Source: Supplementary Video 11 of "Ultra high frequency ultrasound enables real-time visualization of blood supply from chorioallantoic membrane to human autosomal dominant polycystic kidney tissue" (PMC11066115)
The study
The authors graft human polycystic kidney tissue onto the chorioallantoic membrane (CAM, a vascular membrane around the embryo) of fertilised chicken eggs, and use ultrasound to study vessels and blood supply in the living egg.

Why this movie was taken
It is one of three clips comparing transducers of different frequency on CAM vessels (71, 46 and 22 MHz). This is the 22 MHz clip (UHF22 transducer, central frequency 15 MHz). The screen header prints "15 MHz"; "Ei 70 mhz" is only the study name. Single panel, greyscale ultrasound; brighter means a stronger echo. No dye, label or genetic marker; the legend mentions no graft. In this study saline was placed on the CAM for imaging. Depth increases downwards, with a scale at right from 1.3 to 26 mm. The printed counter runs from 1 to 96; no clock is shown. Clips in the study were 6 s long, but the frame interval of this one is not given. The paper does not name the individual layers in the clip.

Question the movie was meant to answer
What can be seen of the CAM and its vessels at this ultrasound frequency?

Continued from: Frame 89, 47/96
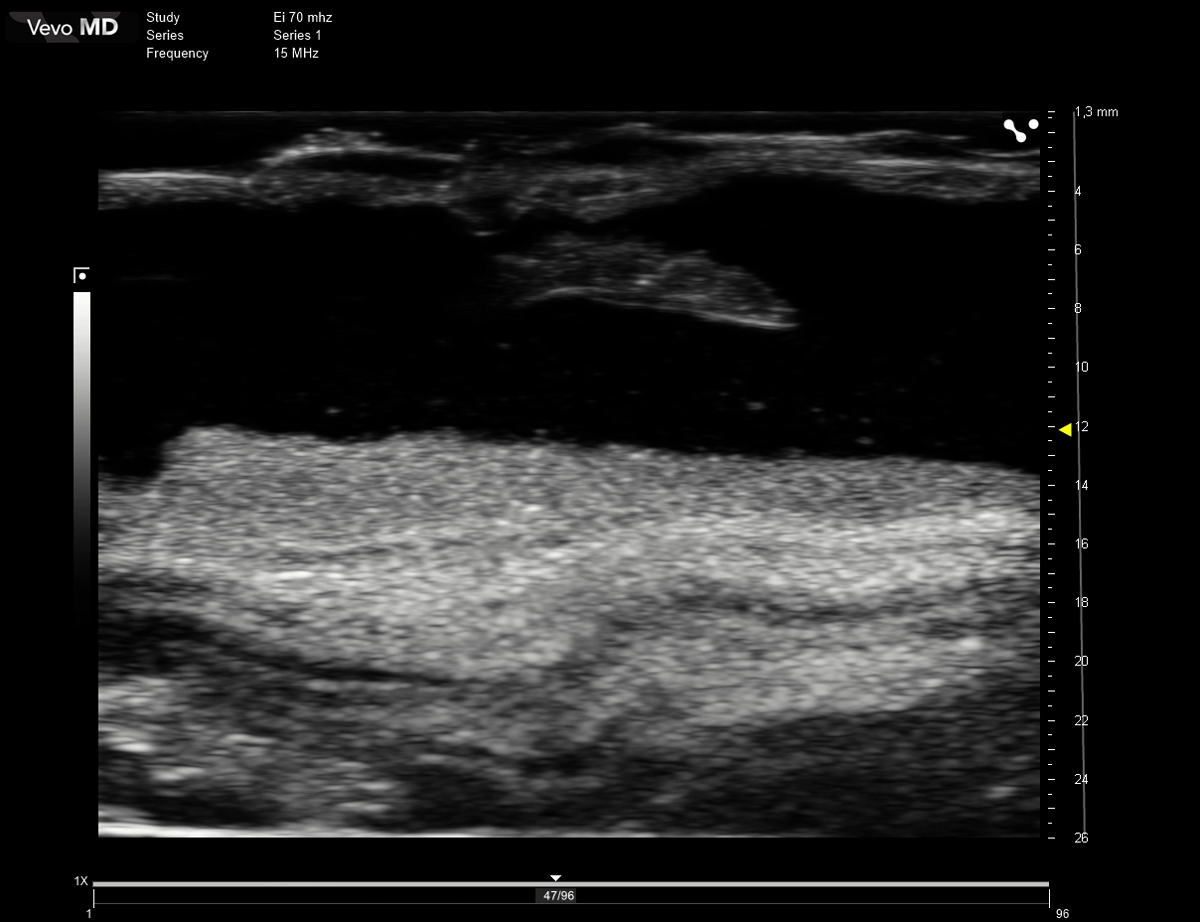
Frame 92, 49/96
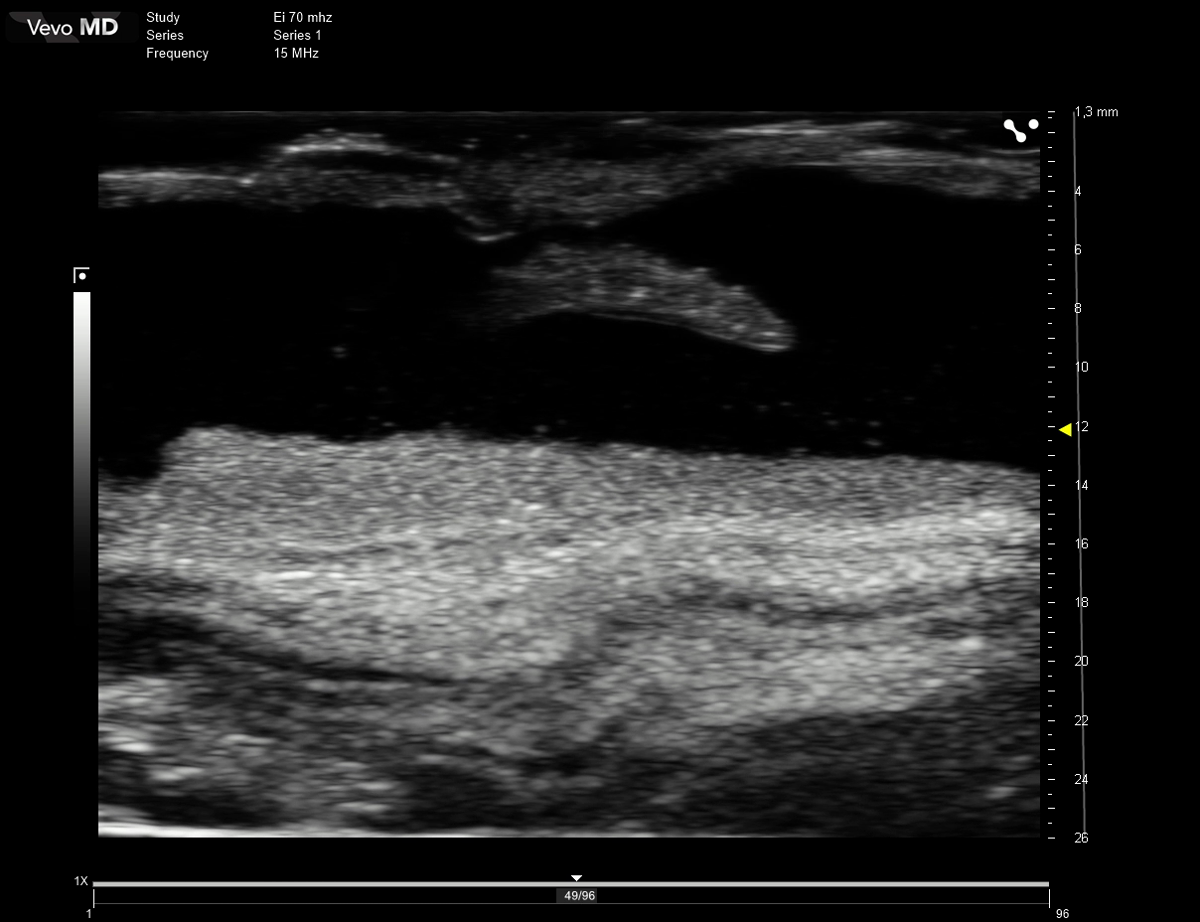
The body has reversed and is swinging down away from the membrane, bending or tilting as it goes. Over two counts its tapered tip sinks about 0.7–0.8 mm, while a bright spot inside it drops only about 0.5 mm, mostly in the second count, and its upper margin about 0.3 mm. Because that spot can be followed, this is real movement within the section and not just a new slice. The tip leading and the lower margin arching suggest coherent, flexible tissue swinging from a part outside the section. An embryonic part moved by muscle twitches, or by the rocking amnion, fits best; a thick membrane fold remains possible.

Specks near the floor drift sideways by about 0.3 mm but hardly sink, so local flow does not explain the swing.

The membrane's underside lifts about 0.2 mm beyond the body's tip, while the rim of its hanging peak brightens. The dark slit inside it has blurred away, weakening its reading as a vessel; no pulse or flow is seen.

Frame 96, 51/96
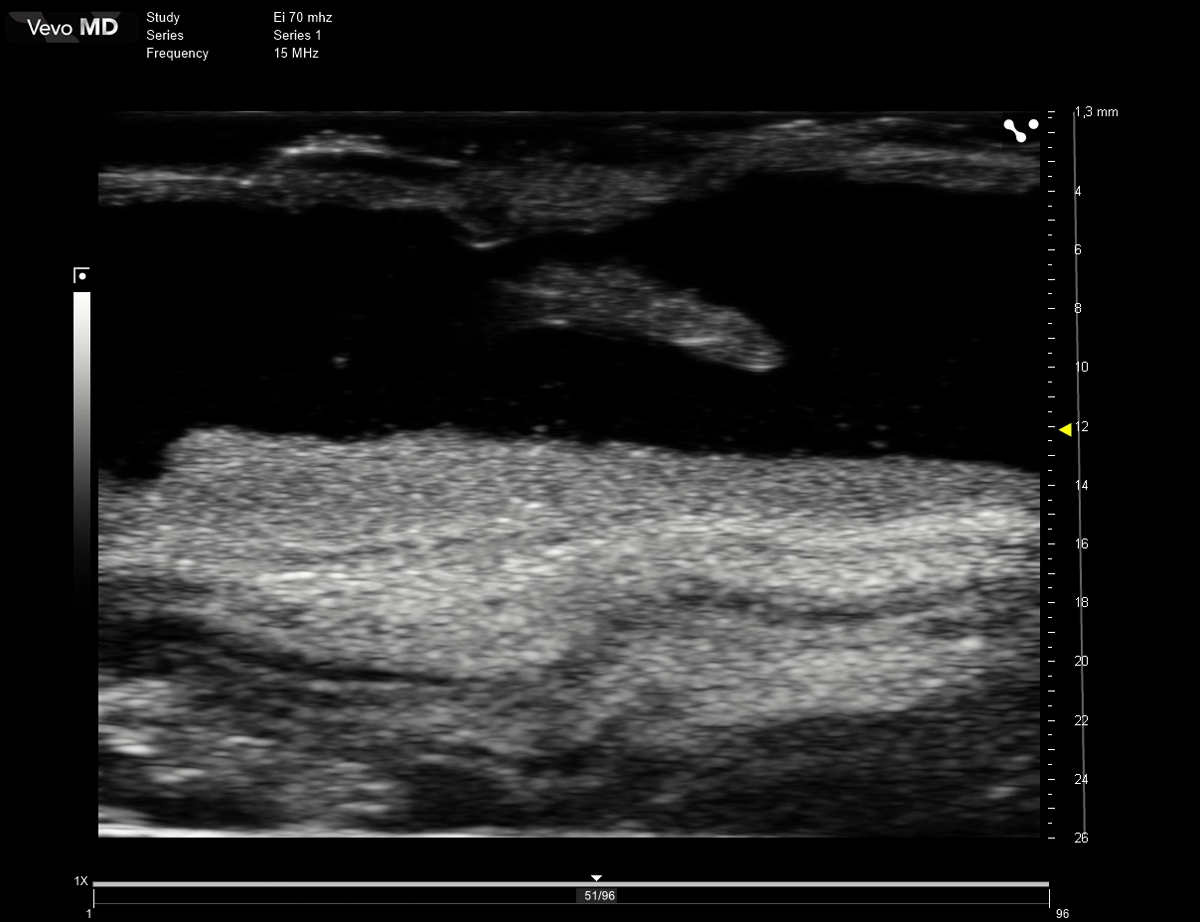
The body keeps swinging down, but the swing is slowing. Its tapered tip sinks about 0.4–0.5 mm in the first count and only about 0.3 mm in the second, while drawing back sideways by 0.3–0.4 mm. The upper margin and the middle of the lower margin drop by a similar 0.5–0.6 mm, so the body now sinks mostly as a whole, less by bending. This could be passive recoil or settling after the jerk, though active movement outside the section is not excluded. A bright streak appears along its lower margin as the rest fades, probably an interface turning square to the beam; it is not clear evidence of bone.

The membrane's hanging peak and underside fall by about 0.2–0.3 mm, reversing the recent lift, while the deep layers hold. This fits the membrane yielding as fluid shifts around the body, which weakens a vascular explanation. One suspended particle sinks about 0.3 mm, while specks near the floor drift sideways. No vessel pulse or blood flow is resolved.

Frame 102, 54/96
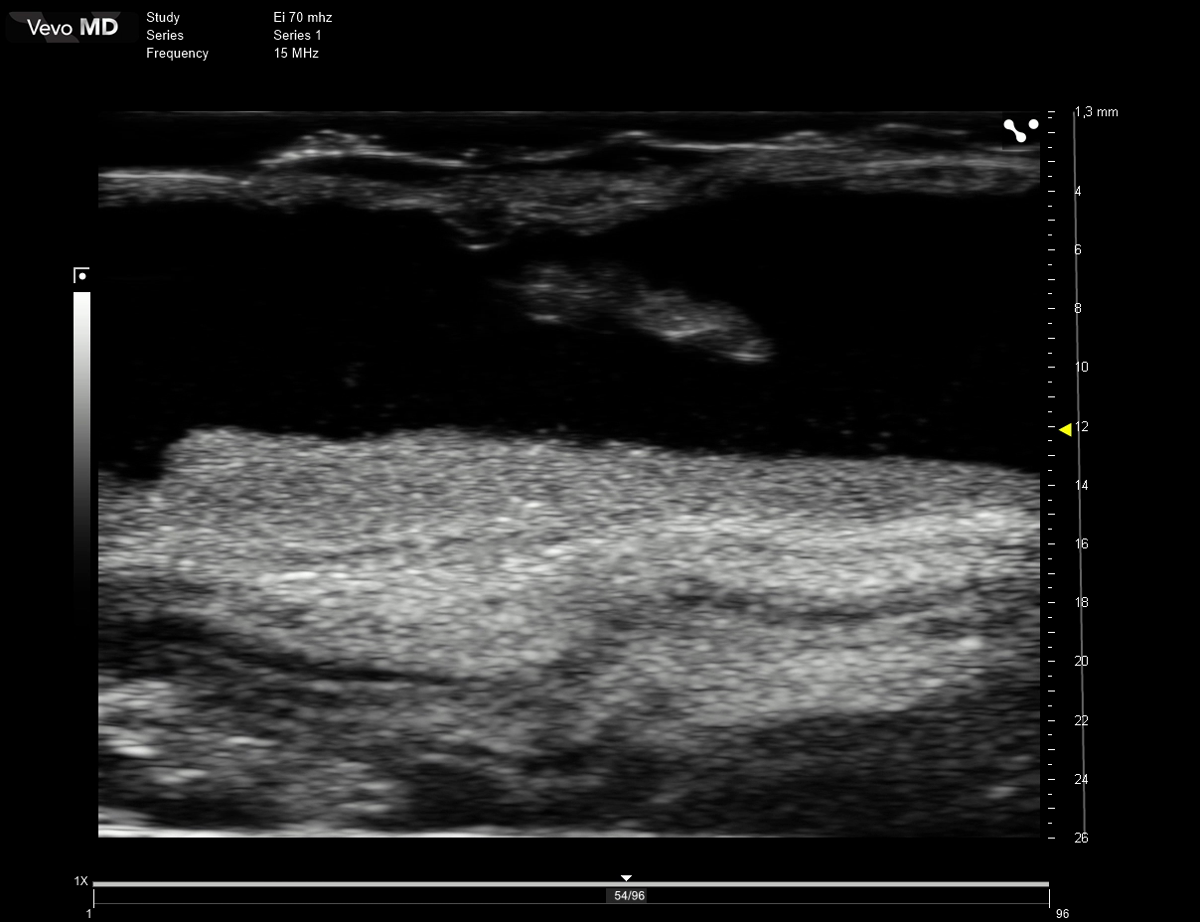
The body's downward swing has ended, and it begins a slow return toward the membrane. Its tip and inner bright streak hold their depth for one count, then rise together by about 0.3 mm, while the body draws sideways by 0.3–0.5 mm. This gentle reversal fits recoil around an unseen attachment, though muscle or amnion activity could add to it. The middle fades between two brighter parts, probably because the body is rolling partly out of the section; nothing shows it dividing.

The membrane now resolves into layers. By count 53 a thin, continuous sheet stands out above the speckled band, separated by a narrow dark gap, and the underside beyond the body's tip drops by about 0.3 mm. A saline surface or a separate membrane layer could give this sheet, and a small plane change could reveal it. The CAM is usually only a fraction of a millimetre thick, so the thicker band may include folds or oblique cuts. No vessel pulse is resolved.

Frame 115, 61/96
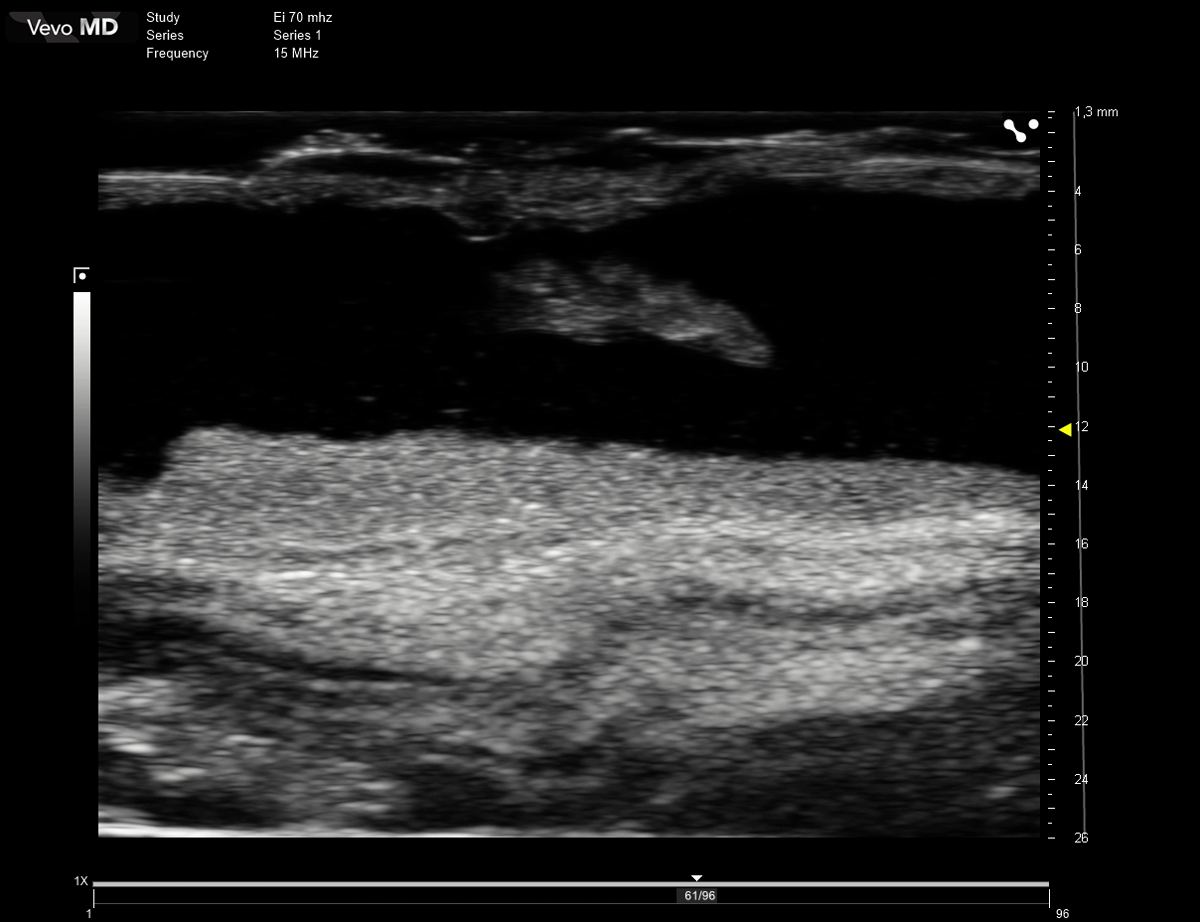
The body finishes its slow return toward the membrane, pauses, then swings down again and rolls further into the section. Its tip rises another 0.3–0.4 mm by count 57, holds until 59, then drops about 0.5 mm by 61, while the inner bright streak falls only about 0.2 mm. The tip therefore bends or tilts downward rather than the whole body settling. The faded middle fills in with speckle beneath one continuous outline, which supports the earlier reading that rolling, not division, had separated the two parts. An interior now about 2.5 mm thick also favours solid embryonic tissue over a thin membrane.

This second, smaller swing suits damped rocking around an unseen attachment, although a weak new twitch is possible. If the clip lasts 6 s, successive upper positions are about 0.7 s apart, much slower than the heart of a warm embryo (at least 160 beats a minute in warmed eggs, PMC10188421), though cooling slows the heart. Slow repetitive leg movements at 0.2–2 Hz are known at day 9 (PMC2700958).

The membrane's hanging peak retracts by about 0.3 mm, and its stretch beyond the body rises by 0.1–0.2 mm at counts 60–61 as its thin upper sheet dims, although the body is now descending; this is probably delayed, fluid-borne movement or a plane change. The deep layers hold, and no vessel pulse is resolved.

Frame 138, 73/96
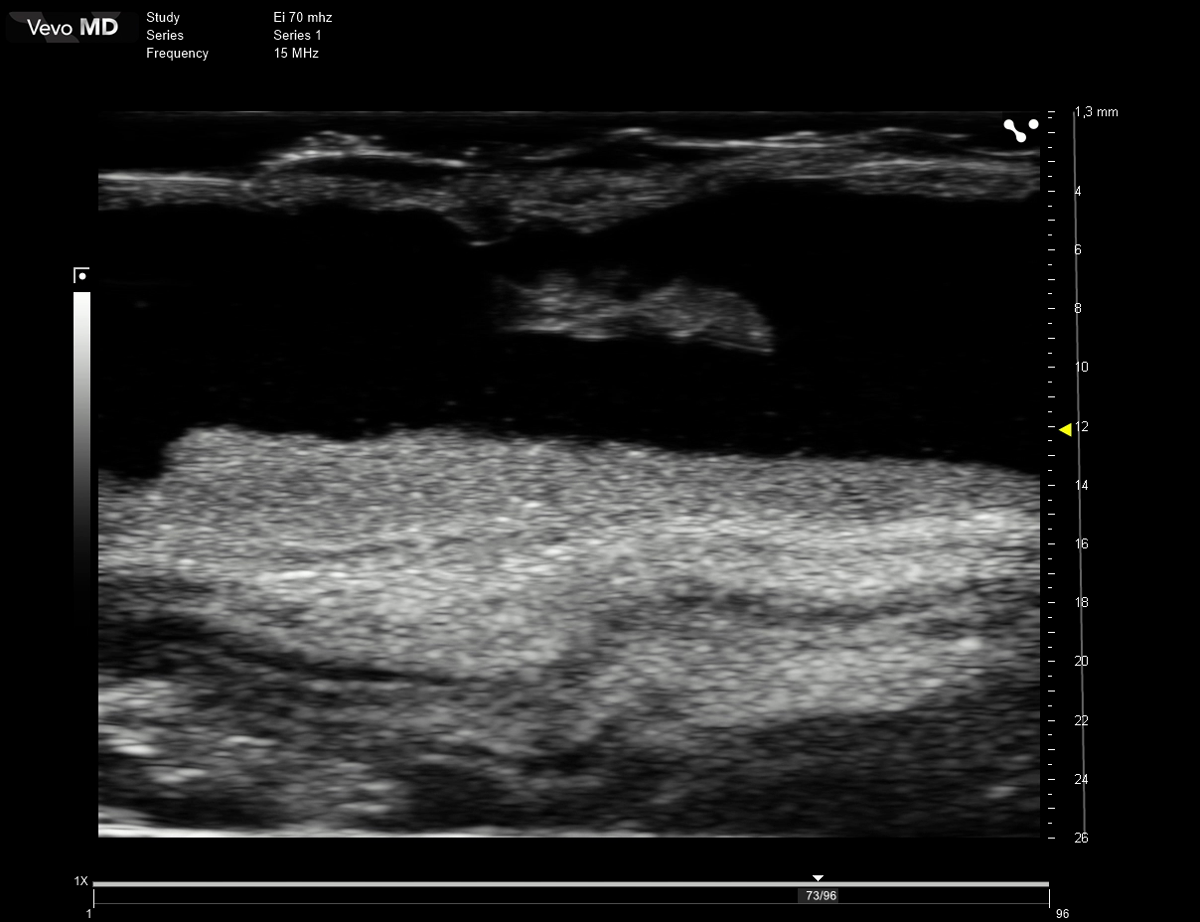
After bobbing gently, the body lifts and tilts again, and the timing suggests a fresh drive. It rises and dips by only about 0.2 mm between counts 62 and 66 and then lies almost still to 69; by 71 its tip is roughly 0.4–0.5 mm higher, then it dips by 0.2–0.3 mm by 73. Because a quick lift follows a pause, damped rocking alone, which I favoured before, now seems less likely. A new twitch or amnion-driven tug would fit better, though rolling could exaggerate the lift. The middle of the lower margin rises too, but only by 0.2–0.3 mm, and the opposite end least, so the whole body rises while rotating tip-first.

The body also turns through the section: bright linear echoes appear inside it at counts 63–65, then fade, and its upper margin later dips into a shallow notch. These could be internal tissue boundaries in an embryonic part, but do not identify muscle, cartilage or a joint, and a folded membrane remains possible.

The membrane's hanging peak drops by at most 0.2 mm, without repeated pulsation; no blood flow is resolved.

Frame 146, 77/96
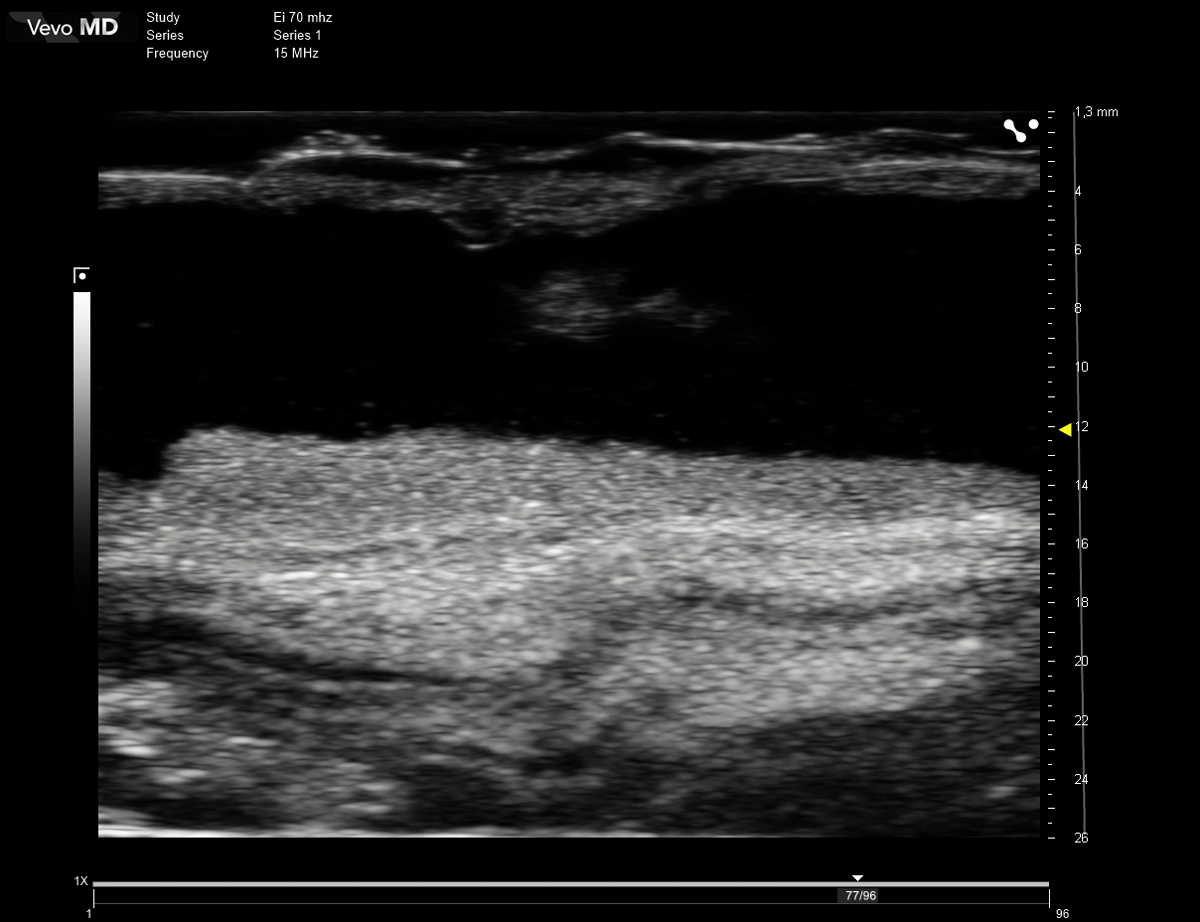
The body reverses again and largely leaves the section, tip first, probably because it is rolling or swinging sideways as it rises. After the small lift, its tip and bulk dip by about 0.3–0.4 mm by count 75. By count 77 its thicker end has then risen by about 0.3 mm while its echo fades, most abruptly between 76 and 77, when the tip disappears. The upper notch deepens into a waist and then a faint gap, but the tissue rejoined after an earlier gap, so this is probably an oblique cut through an uneven body. An embryonic part still fits best, with a thick fold possible.

One speck beside the body sinks roughly 0.7 mm while another near the floor hardly moves, so local flow remains uneven.

The membrane's hanging peak sinks by only about 0.1 mm, but its rim sharpens around a dark interior about 1.5 mm wide and under 1 mm deep. That could be a large vessel cut across or obliquely, though the flattened shape also suits a fold, and a slight plane change is possible. The upper sheet sharpens too. Neither pulse nor blood flow is resolved.

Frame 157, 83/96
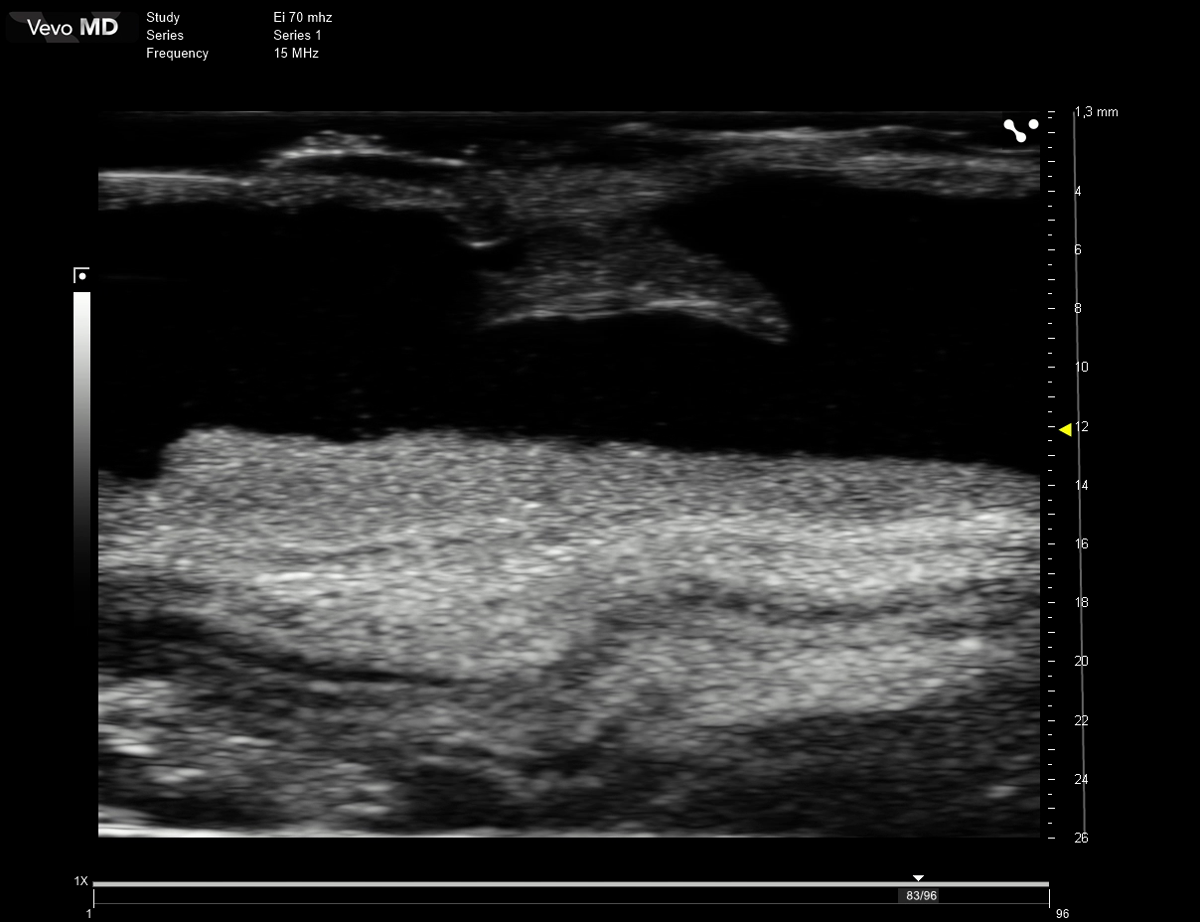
The body did not leave the section, as I suggested last time: it comes back, then makes another fast jerk that brings it up against the membrane, at least in this section. From count 77 it rises slightly to 79, then sinks by about 0.3 mm to 82 as it slowly turns back in, its echoes brightening and its waist filling. Within the next count its profile widens from about 8 to over 10 mm, its tapered tip reaches further out, and its lower margin rises by about 0.6–0.8 mm and becomes one bright arch.

The fluid gap above it closes, so body and membrane look continuous. They were clearly separate before, so this is probably contact or oblique overlap, not proof of attachment. The membrane beside the contact lifts by 0.2–0.25 mm within this count and less far beyond it, and its upper sheet fades, probably because it is pushed and tilted; the peak's rim barely shifts.

The deep layers hold, so gross probe motion is unlikely. Abrupt jerks at counts 33, 46 and 83, separated by slower swings, suit embryonic twitches, though an amnion-driven tug remains possible. No vessel pulse or blood flow is resolved.

